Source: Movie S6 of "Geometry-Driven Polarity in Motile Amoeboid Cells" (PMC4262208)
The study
The authors put starved Dictyostelium discoideum amoebae in PDMS microchannels on glass (5, 10 or 20 µm wide, 20 µm high), with a gentle buffer flow and no imposed chemoattractant gradient, and study how confinement affects cell movement, shape and the cytoskeleton.

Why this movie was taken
It is the myosin II test. The cells are myosin II heavy-chain null (HS2205) and express LimE-GFP (green), a marker of filamentous actin. There is one fluorescence panel; the channel walls are not labelled. The main experiments use 10 µm channels, but the width is not stated for this movie. Confocal imaging in this study was generally of one plane through the middle of the cell body, at 0.5 frames per second (about 2 s apart); the interval for this file is not confirmed, and many of its frames are repeats. No clock or scale bar is visible in the frames supplied. The movie was identified from file order and the green label.

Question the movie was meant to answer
Without myosin II, how does a cell in a microchannel move and change shape, and where is its filamentous actin over time?

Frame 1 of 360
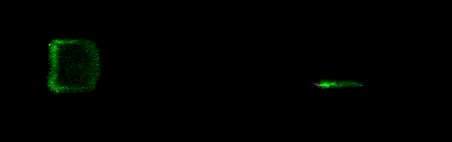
These starved Dictyostelium amoebae crawl by polymerising actin beneath the membrane, and in microchannels the walls limit where that actin can push. Normally, branched actin extends the front, while myosin II filaments gather at the rear and sides, where they contract the cortex, retract the tail and suppress stray protrusions. These cells lack the myosin II heavy chain, so the movie tests whether actin assembly and the remaining motors can polarise and move a confined cell without that contraction. LimE-GFP reports filamentous actin, with some unbound probe in the cytoplasm.

The larger cell is block-shaped, with two straight, parallel sides that probably press against the unlabelled channel walls, making it a plug across the channel. Its filamentous actin is concentrated in the cortex around a dim interior and is already asymmetric: a thick band lines one free end and continues along both sides, while the opposite, slightly bulging end has a weaker rim. The actin-rich end is probably the leading edge, but a single frame cannot show direction, and F-actin can also accumulate at a rear. A second LimE-positive body, probably another cell, is a thin sliver apparently flattened along one wall, brighter toward one end; this plane may miss much of its volume.

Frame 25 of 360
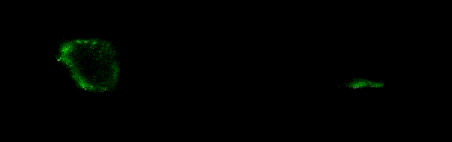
The larger cell is crawling away from its actin-rich end, so that end is the rear, and my earlier guess that it was the leading edge was wrong. The weakly labelled bulging end advances fairly steadily, its rim becoming somewhat more distinct, probably through actin assembly pushing the membrane forward. The rear follows unevenly: its cortex peels forward along one wall first, while the opposite corner stays nearly fixed and begins to move only late. This shears the block into a slanted shape with a blunt, F-actin-rich tail.

Some retraction is therefore possible without myosin II. Tension transmitted from the advancing front, a crosslinked rear cortex or other motors could drive it, while lingering adhesion or wall friction probably holds the lagging corner. The thin cell travels the same way, also brighter toward its rear; late on its front stalls while its tail catches up, shortening it. Shared direction leaves some help from buffer flow possible, but staggered front and rear movements favour active crawling.

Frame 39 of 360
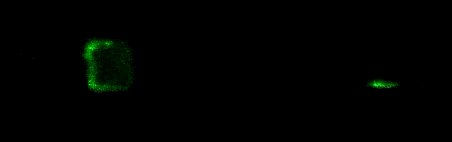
The lagging rear corner has now released and caught up, so the larger cell returns from a slanted block to a nearly square plug. Its two rear corners take turns: the corner that retracted earlier barely moves until about frame 34, while the other, drawn out to a point at first, sweeps forward along its wall. The front advances more slowly than this corner, so the cell shortens on that side. Without myosin II, local detachment followed by recoil of a taut, crosslinked actin cortex could explain this. At least one LimE focus along that wall stays nearly in place as the cell passes and ends at the rear corner, suggesting an actin-linked wall contact, though adhesion is not labelled.

Filamentous actin remains a U along the rear and sides, while the front rim fades even as it advances. Thin actin assembly or internal pressure could drive that front.

The thin cell moves quickly until about frame 32, then slows while the larger cell continues, which argues against flow simply carrying both.

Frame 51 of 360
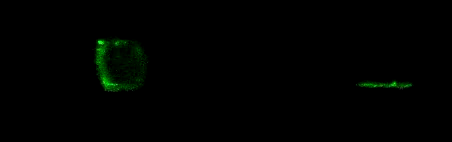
The thin cell has lost its one-way polarity and is stretching along its wall in both directions. Its front extends first, until about frame 43, then its former tail pushes backward as the front creeps on. It ends clearly longer and thinner, with filamentous actin spread along its length instead of concentrated at the rear. Flow alone would not push opposite ends apart, so this is probably active protrusion or spreading. Myosin II normally helps suppress protrusions at the rear, so its absence may permit this, but one cell without a control cannot prove it.

The larger cell stays polarised and keeps its length, its rear following its advancing front. One rear corner moves up quickly by about frame 45, then nearly stops as a LimE focus brightens there. That focus and another ahead of it barely move while the cell passes, strengthening the case for actin-linked wall contacts. The opposite corner advances again, re-slanting the rear. The front rounds, with its F-actin rim still weak.

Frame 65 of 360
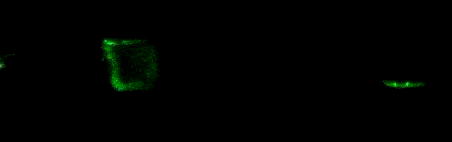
The thin cell resolves its two-way stretch by withdrawing its backward extension, so it again moves in its original direction. Its front creeps ahead, mostly before frame 56; from about frame 58 the rear part loses LimE signal, narrows to a faint thread by frame 63 and is gone from this plane by frame 65, leaving a shorter cell. Local actin disassembly and passive recoil could do this, so losing a competing protrusion apparently does not require myosin II.

The larger cell's front keeps advancing with a weak rim, and the cell lengthens slightly because the same rear corner lags throughout. The rear edge moves up slowly until about frame 58; then its middle and the opposite corner pull ahead, leaving a stepped rear at frame 63. The bright focus at the lagging corner has faded by frame 58, yet the corner still lags while F-actin strengthens along its wall, including a new focus that stays in one place from frame 61. A succession of wall contacts, rather than that one focus, could explain the continuing drag.

A third LimE-positive body, probably a cell, enters behind it from frame 58 with a slender leading projection.

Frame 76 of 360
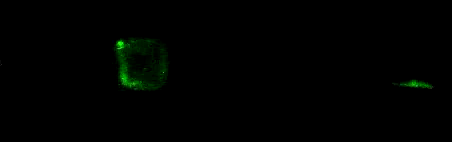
The larger cell straightens its slanted rear again: the lagging corner releases and sweeps forward mainly after frame 69, while the opposite corner keeps roughly the front's pace. The front advances until about frame 72, then slows, so the cell shortens along the formerly lagging side. As this corner catches up, LimE signal fades along the adjacent wall, and from about frame 74 a compact focus brightens at one fixed spot just ahead of the corner, which moves up to it by frame 76. Loss of wall-associated F-actin may reduce drag and allow recoil, while the new focus, like the earlier stationary ones, is probably another actin-linked wall contact where the corner next comes to rest. The front rim remains weak.

The thin cell keeps its restored direction, its F-actin now concentrated mid-body ahead of a faint, tapering tail.

The third body advances slightly until about frame 69, then withdraws, losing its projection from view. If not simply leaving focus, this retraction opposes its neighbours' movement and argues against shared flow.

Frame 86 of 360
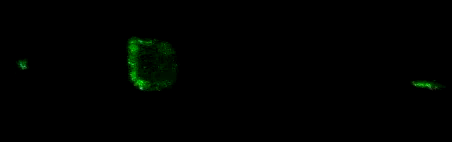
The larger cell frees its rear by leaving the LimE focus behind. The focus holds its place while the rear cortex moves on, lies just outside the cell at frame 81, and is gone by frame 83, so it is probably an anchored wall contact or a retraction-fibre remnant. Once free, that corner moves up and F-actin strengthens behind it, making a more continuous rear band by frame 86. The opposite corner also rounds and peels forward, so both sides of the rear are moving. The front advances with its rim still weak, but more slowly than the rear, and the cell shortens slightly.

The thin cell withdraws its tapering tail, mostly by frame 81, while its dim front extends and F-actin again lies toward the rear.

A small LimE-positive body appears well inside the channel by frame 85, with no visible approach. It probably rose into this plane, perhaps as part of the third cell, which weakens my earlier retraction argument against flow.

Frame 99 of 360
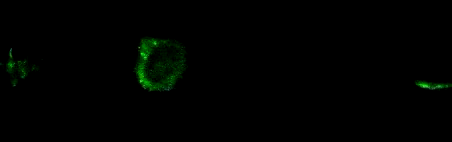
The larger cell now frees its rear at several small points, and its blunt tail rounds into a convex edge. The corner that had begun peeling rounds further by frame 88, while the opposite one lags, drawn into a short LimE-positive point at frame 90, then snaps forward by frame 93. Tiny LimE specks remain at the vacated positions and are gone by frame 97, probably torn retraction fibres. Detachment therefore proceeds by local release without myosin II, while F-actin persists as a patchy rear band and the weakly rimmed front advances steadily.

The thin cell pauses, then extends its front to the edge of view by frame 97 while its rear only creeps, so it lengthens.

The third body becomes several changing F-actin patches, some faintly linked, with thin streaks and, late on, a slender projection, but no clear net advance. This fits one cell's protrusions crossing the imaging plane, supporting the idea that it rose into focus; by frame 99 the patches are fading, through disassembly or focus loss.

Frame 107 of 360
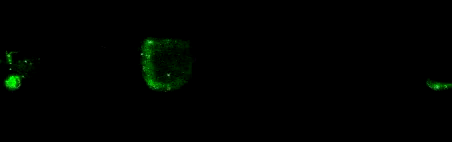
The third body builds a dense, rounded F-actin structure at its wall-side end, while its other patches thin out. A small LimE cap brightens there at frames 102 to 103, becomes a ring around a dimmer centre at frame 104, and is filled and much brighter by frame 106, with little change afterward. Rapid actin assembly in a blunt protrusion growing into this plane could produce ring, then disc; a closing macropinocytic cup is another possibility. A myosin-driven bleb is less likely, since bleb formation in Dictyostelium normally needs myosin II. Nearby, a slender process bends and leaves separate specks, probably as it retracts or leaves the plane.

The larger cell flattens its convex rear as the bulging middle catches up with a nearly stationary corner. Its weakly rimmed front advances and fills out along one wall, restoring a squarer plug. F-actin stays concentrated at the rear.

The thin cell retracts its LimE-rich rear steadily after frame 100; its front is out of view, so shortening cannot be judged.

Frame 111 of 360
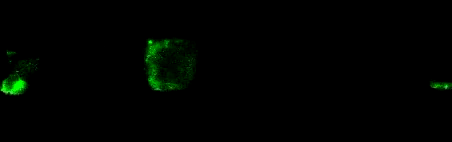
The third cell's dense F-actin structure is spreading and becoming polarised. It widens along its wall in both directions, fastest through frames 108 to 110, and its fairly uniform disc resolves into an intense mass on the side facing the larger cell, with a dimmer interior and thinner cortex behind. A closing macropinocytic cup should narrow, so this expansion better fits a blunt, actin-driven protrusion or more of the cell body entering the plane; a spreading actin wave is also possible. The slender process nearby thins to a faint remnant by frame 111, so F-actin may be concentrating in one dominant protrusion without myosin II.

The larger cell's weakly rimmed front creeps forward. A LimE focus just inside one rear corner brightens to a peak near frame 109 and stays put while the rear edge, including that corner, moves up toward it, again consistent with a local wall anchor. It is not yet holding the corner back. F-actin remains a rear-and-side U.

The thin cell draws in its upturned tail, flattening it against the wall.

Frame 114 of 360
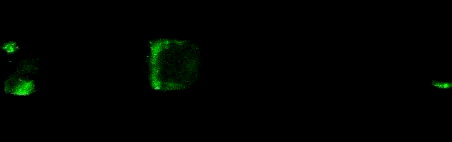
The third cell's wall-side protrusion is now advancing toward the larger cell: its actin-rich leading side moves steadily along the wall while its rear cortex follows only a little, so it lengthens. This favours active protrusion over simple entry into the plane. The dense LimE mass becomes broader and dimmer as it advances, probably through actin turnover and dispersal, though drift out of focus could contribute.

A second F-actin patch grows near the opposite wall, from a faint trace at frame 112 to a bright, rounded patch by frame 114. My idea of one dominant protrusion is therefore weakened. Faint signal between the patches fits one cell spanning the channel, with competing protrusions that myosin II would normally help restrain.

The larger cell pulls in its bulging mid-rear, leaving a straight, more continuous F-actin band. The corner focus stays put and is nearly gone by frame 114, suggesting that its wall contact is disassembling. The weakly rimmed front creeps on, and the thin cell's tail advances slightly.

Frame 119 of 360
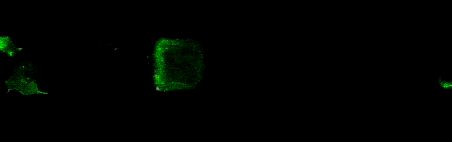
The third cell's wall-side protrusion stops advancing broadly and extends a slender process instead. Its leading side pushes on until about frame 117, then stalls as a thin, filopodium-like projection lengthens along the wall by frame 118. The dense LimE mass meanwhile fades to weak, patchy signal, so the broad push probably ended as its actin network disassembled, though focus drift could add to the dimming.

The patch near the opposite wall brightens and widens through frame 116, then its dense core shifts away from the larger cell and out of view. A short spike on its near side stays almost in place, like a tethered filopodium or retraction fibre. These opposite movements fit competing protrusions, but two separate cells now look equally possible.

The larger cell advances at nearly constant length. One rear corner rounds and moves up by frame 117; the other lags at a stationary LimE focus still present at frame 119. The F-actin U and weak front rim persist. The thin cell's tail advances mainly after frame 116.

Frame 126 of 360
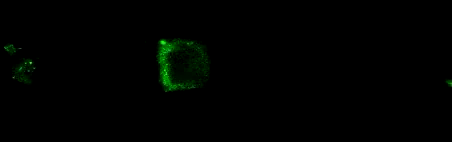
The larger cell switches which rear corner holds it back. The wall focus at its lagging corner fades by frame 121, and that corner then pulls forward steadily through frame 126, while the opposite corner moves much less. A new LimE focus is present at this opposite corner from about frame 120 and becomes compact and brightest by frames 125 to 126. The rear slants again as the weakly rimmed front advances. One actin-linked contact therefore seems to disassemble as another forms on the other side, although F-actin gathering at a lagging corner is also possible.

The third body's slender wall process holds its length until frame 121, then shortens and is gone by frame 125. Its base thins to dim signal with scattered puncta, fitting actin disassembly and retraction without myosin II. The patch near the opposite wall also shrinks, leaving its spike behind as a stationary speck, probably a tethered remnant. Because both patches fade together, withdrawal from the imaging plane may contribute; one cell or two remains unresolved.

The thin cell draws in its upturned tail after frame 120 and has nearly left the view.

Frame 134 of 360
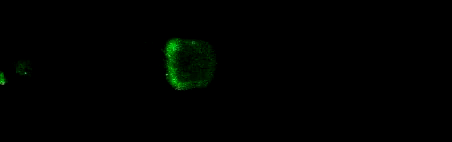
The larger cell releases both rear corners, so its slanted tail becomes rounder and sweeps forward. The bright LimE focus at the held corner dims without moving and is gone by frame 129, leaving a small point; only then, mainly through frames 130 to 131, does that corner round and move up. This order again fits disassembly of an actin-linked contact permitting recoil, and shows that the new hold was brief. The opposite corner had already begun rounding and continues forward. F-actin remains as a broad patch at the freed corner and a band along the rear, so crosslinked cortex could still supply tension without myosin II. The weakly rimmed front advances more slowly than the rear, and the cell shortens slightly.

The third body's smaller patch disappears by frame 129 and its larger one shrinks to dim signal with a few puncta, through disassembly or withdrawal from this plane. From about frame 130, another F-actin-rich edge enters along the thin cell's wall; it could be a new cell or another protrusion of the third. The thin cell has left view.

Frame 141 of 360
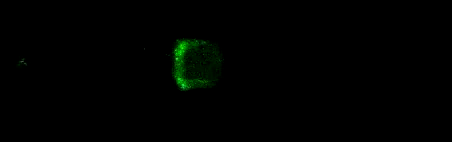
The larger cell now moves at nearly constant length, its rear keeping pace with its weakly rimmed front, so protrusion and retraction stay balanced without myosin II. The corner freed earlier keeps coming forward, and its broad F-actin patch is drawn into an oblique band around the corner by frame 139. This probably reflects the cortex deforming as the corner retracts, with some actin turnover. A small LimE point at the wall holds its place from frame 136 as that corner approaches, and has faded by frame 141. A speck just behind the rear also dims then, probably a detached retraction-fibre remnant. The opposite corner barely moves until about frame 139, then creeps up as F-actin becomes more distinct there and along its wall, again fitting local drag, though assembly could follow the lag rather than cause it.

The F-actin-rich edge that had entered behind withdraws gradually and is gone by frame 141, fitting a transient protrusion better than a steadily advancing cell. The third body dwindles in place to a few puncta, through disassembly or focus loss.

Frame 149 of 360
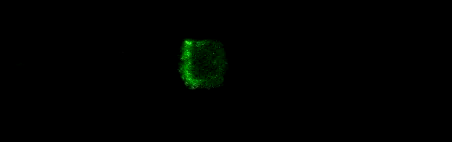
The larger cell peels its rear cortex off several small holding points, so the whole tail moves up while the weakly rimmed front creeps on and cell length changes little. A LimE speck embedded in the rear edge at frame 141 keeps its position as the cortex advances. It lies just outside the cell by frames 144 to 145 and is gone by frame 146, like the earlier probable retraction-fibre remnants. The corner that had been creeping along its wall pulls in during the same period, leaving a small point at the wall and a notched outline that smooths by frame 146. The opposite corner moves mainly before frame 144, then slows and gains a brighter LimE focus by frames 148 to 149, perhaps the next hold.

F-actin along the first corner's wall becomes weaker and more diffuse while the rear band persists, suggesting side-cortex turnover without loss of polarity. The third body's last puncta fade almost completely, through disassembly or focus loss.

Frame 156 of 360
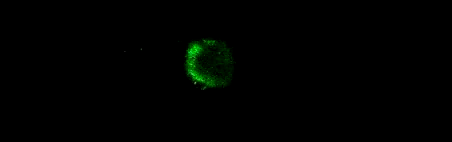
The larger cell is peeling both rear corners off the walls, so its square tail rounds into a continuous F-actin crescent while the weakly rimmed front keeps advancing. The LimE focus at the held corner proves to be the next hold, as suspected: it stays in place while the cortex draws away from it by frames 153 to 154, then dims and is lost by frame 156. Here the cortex starts to separate before the focus disappears, so pulling may help break the contact rather than simply waiting for disassembly. F-actin thickens in the rounded cortex just inside that corner, through recoil, new assembly or both.

The opposite corner also rounds, leaving small LimE specks near the wall, probably retraction-fibre remnants. Both sides now have shorter wall contact and the front corners round too, yet length changes little. Tension in a crosslinked cortex, perhaps with other motors, could round the cell without myosin II.

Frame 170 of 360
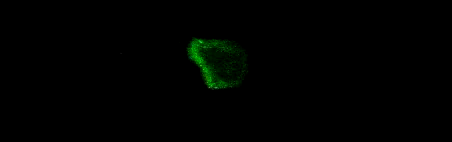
The larger cell reverses its brief rounding: one rear corner spreads back against its wall and holds while the front keeps advancing, so the cell lengthens by roughly a fifth. The corner that had just lost its LimE focus becomes angular again by frames 163 to 165. It then hardly advances and even bulges slightly backward by frame 170. The middle and opposite side of the rear keep moving up throughout, so the smooth crescent becomes a slanted band and finally a concave edge.

F-actin stays thick along this edge and along the lagging corner. An elastic, crosslinked cortex stretched between two wall contacts could curve inward without myosin II. The backward bulge could instead be a weak rear protrusion, which myosin II would normally help suppress. No bright, stationary focus clearly precedes this hold, so broader adhesion or wall friction may suffice. The front rim remains weak and rounded, and the retraction-fibre specks have gone.

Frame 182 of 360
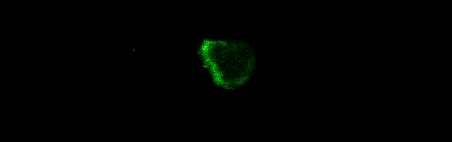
The larger cell ends its rear hold and pulls the stretched corner in, so the tail now moves slightly faster than the front and the cell shortens a little. The lagging corner barely moves until about frame 172, then advances steadily. As it leaves, a small LimE speck stays where the backward bulge had reached, briefly linked to the cell by a thin spike at frame 176, faint by frame 178 and gone by frame 180. This is probably a torn retraction fibre, so the bulge now looks more like tethered cortex than the weak rear protrusion I suggested.

The rear's concavity straightens by about frame 178, fitting recoil of the taut, crosslinked F-actin band without myosin II. The opposite corner moves little until then, and rounds off its wall by frame 182, reducing wall contact there. Short LimE streaks appear along the rear edge from frame 180, with one left protruding behind a shallow notch, probably another small attachment. The front keeps advancing with a weak rim.

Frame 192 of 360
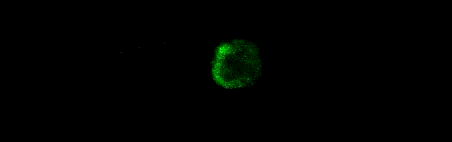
The larger cell tears its last held rear corner off the wall and rounds up, again without myosin II. That corner narrows to a LimE-positive point that stays fixed from about frame 184 while the cortex beside it moves forward. By frame 189 only a thin tether joins the point to the cell. The link is nearly broken at frame 190 and gone by frame 192, so the cortex pulls away before the point disappears, which fits a retraction fibre under tension rather than a contact that disassembles first.

F-actin gathers into a rounded patch just inside the freed corner, through cortical recoil, new assembly or both. The opposite rear side hardly moves, so the slanted rear evens out into a thick crescent that continues along that side. The small spike and notch are lost by frame 185, consistent with a brief attachment. The weakly rimmed front creeps on, slower than the freed corner. The nearly circular outline suggests less wall contact, with tension in a crosslinked cortex probably doing the rounding.

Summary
Starved *Dictyostelium* amoebae push their front forward while adhesion and a crosslinked actin cortex shape and hold the rear. These cells lack myosin II, yet the main, plug-shaped cell moved in one direction throughout: about three starting body lengths by frame 192 and nearly seven by frame 360. Its F-actin formed a U or crescent along the rear and sides, two to four times brighter than the front edge.

Its front advanced fairly evenly; its rear came forward in steps. Corners lagged, slanting the tail, then released (frames 25–39, 65–76, 119–134). The clearest LimE foci lay along one wall, stayed put as the cell passed, and either faded before release (about 129) or were left behind as the cortex pulled away (81–83, 184–192). The cell rounded by frame 156, lengthened about a fifth by 170, and was nearly circular by 192. The other corner then held (193–203), reversing the slant. Later the cell became a shorter block, slanted strongly (290–305), and ended as a small wedge.

The thin wall cell stretched in both directions (39–51), withdrew its backward extension (51–65) and left view by 132. Behind the main cell, F-actin-rich patches and protrusions grew and disappeared (85–149).

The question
The movie answers this partly. Without myosin II, the main cell moves persistently: its front advances steadily while its rear peels off the walls corner by corner, changing shape from block to slanted plug to nearly round and back. Its F-actin stays concentrated along the rear and sides. A weak front rim is visible early, but from about frame 190 the front is no brighter than the interior.

The myosin II-positive walker in Movie S4 differs: it is about twice as long as wide, sends ragged protrusions ahead, and has its brightest F-actin along the side walls rather than in a rear U. These are single cells with different LimE labels, so the contrast suggests, but does not prove, an effect of myosin loss. In other, shallower channels with a chemoattractant gradient, myosin II-null cells also moved, but more slowly than wild type (PMC7849737).

What drives the front, and what retracts the rear, is not shown. Speed cannot be given because scale and interval are unconfirmed, and flow may assist. The cell's section nearly halves in area by the end, through shape change, focus or both.

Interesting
1. Stationary LimE foci (46–57, 74–81, 103–113, 120–128, 147–154, 184–190). Several, each lasting about 6–12 frames, form one after another along the same wall, and rear corners often come to rest there. In other channels, similar stationary wall foci form repeatedly and are read as adhesive contacts (PMC7849737). I am fairly confident in local wall contacts, less that they time release, since some holds had no clear focus (156–170). Image LimE with paxillin or talin, and vary wall coating.

2. Persistent advance of an actin-poor front. Thin actin assembly, internal pressure or actin outside this plane could drive it. Blebs are unlikely, because myosin II-null cells are reported not to make them (PMC5051935). Test with 3D imaging, actin-assembly inhibitors, and flow stopped or reversed.

3. Rear recoil and rounding without myosin II (149–156, 184–192). Elastic tension in crosslinked cortex, perhaps with other motors, could suffice. I am confident about the shape change and unsure of the force. Test with laser cuts of rear cortex, and by removing crosslinkers such as cortexillin in null cells, alongside a myosin II rescue.

